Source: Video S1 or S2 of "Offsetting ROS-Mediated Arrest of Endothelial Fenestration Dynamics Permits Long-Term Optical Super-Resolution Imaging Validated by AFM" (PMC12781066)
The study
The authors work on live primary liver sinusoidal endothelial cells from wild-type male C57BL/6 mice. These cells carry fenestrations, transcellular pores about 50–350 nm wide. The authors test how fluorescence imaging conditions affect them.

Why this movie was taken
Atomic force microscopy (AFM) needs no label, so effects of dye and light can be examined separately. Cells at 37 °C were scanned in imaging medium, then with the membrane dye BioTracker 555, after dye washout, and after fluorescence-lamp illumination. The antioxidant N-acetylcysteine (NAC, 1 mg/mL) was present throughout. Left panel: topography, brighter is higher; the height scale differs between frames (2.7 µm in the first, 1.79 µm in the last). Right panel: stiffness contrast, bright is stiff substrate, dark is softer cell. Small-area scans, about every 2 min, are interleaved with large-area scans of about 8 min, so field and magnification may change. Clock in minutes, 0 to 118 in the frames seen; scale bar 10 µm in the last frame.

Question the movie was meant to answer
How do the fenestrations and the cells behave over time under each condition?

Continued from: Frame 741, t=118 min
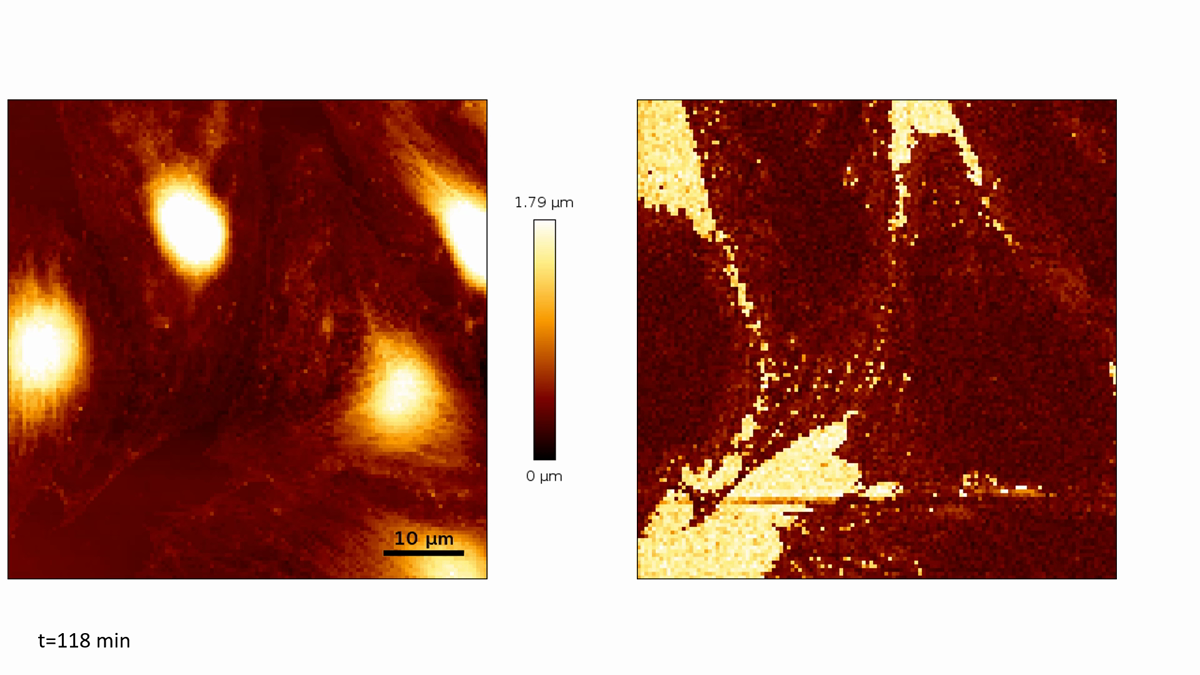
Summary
Liver sinusoidal endothelial cells keep a very thin cytoplasmic sheet whose fenestrations cluster in sieve plates between taller struts, probably actin. From other work, this sheet filters plasma to hepatocytes, and most fenestrations of cultured cells stay open for under 20 minutes on an actin-spectrin scaffold [PMC7311612]. The struts were already being rebuilt at 8–22 min, before dye. After BioTracker 555 was added at 23 min, pores registered more sharply by 29 min. From 33 to 42 min older plates lost pores while nearby sheet gained fewer. After the 53-min rinse, part of a cell contracted at 65–71 min and a micrometre-wide internal gap closed. Another patch held well-organised plates from 80 min. It kept reshaping through a first lamp exposure at 85 min and a second at 100 min, then remodelled more slowly and lost pores by 116 min.

At the tissue scale, cells and nuclei stayed in place. Bare substrate doubled from about 4% to 8–9% of the matched area between 0 and 74 min, before any marked light, then hardly changed in total. Stiff points outside the gaps fell from about 6% to under 3% between 74 and 118 min.

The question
The movie answers partly. Fenestrations persist and turn over before dye (8–22 min), with dye (29–50 min), after rinsing (60–85 min) and after light (87–116 min). No condition produced rounding, collapse or complete pore loss. The retreat of margins belongs to the period before light. Two changes follow the exposures. Pore cover in the close-up patch, about 13% at 80–90 min, slips to about 11% from 93 to 107 min and under 9% at 116 min. Successive pore maps also overlap more after the second exposure, about 0.6–0.7 against 0.45, returning towards the earlier value by 114–116 min, while the framework stays steadier. In a companion recording with another membrane dye, pores became almost fixed in place within minutes of a 30-second exposure, so the slowing here is milder. That recording differs in dye and probably in other conditions, so it does not show that NAC protects. The conditions were applied in sequence, the detailed patch changed, a blunter tip would also hide narrow pores, and sampling of about 0.1 µm prevents diameter measurement. Without untreated or NAC-free cells, the movie cannot separate dye, light, time and repeated scanning.

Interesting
Sieve plates formed beside a dismantling bundle. The diagonal bundle strengthened after the first exposure, was faint by 99 min, and pores appeared beside it, forming plates by 100–103 min. Bundles may hold sheet closed to perforation. Moderately confident of the sequence, not the cause; image labelled actin at low light with AFM, and locally inhibit myosin or depolymerise actin.

An internal gap about 1.2 µm wide began to shrink by 69 min and was closed at 70 min. Active actin-driven sealing, as in tunnels through other endothelial cells [PMC5490010], or compression by the contracting sheet could do this. Confident it closed, unsure how; faster scans with Arp2/3 or myosin inhibitors would distinguish them.

Turnover slowed after the second exposure. Light acting on residual dye may cross-link the membrane or its cytoskeleton, or the patch may simply have settled. Confident of the slowing, low confidence in the cause; compare illuminated and dark patches of the same age, with and without dye and NAC.

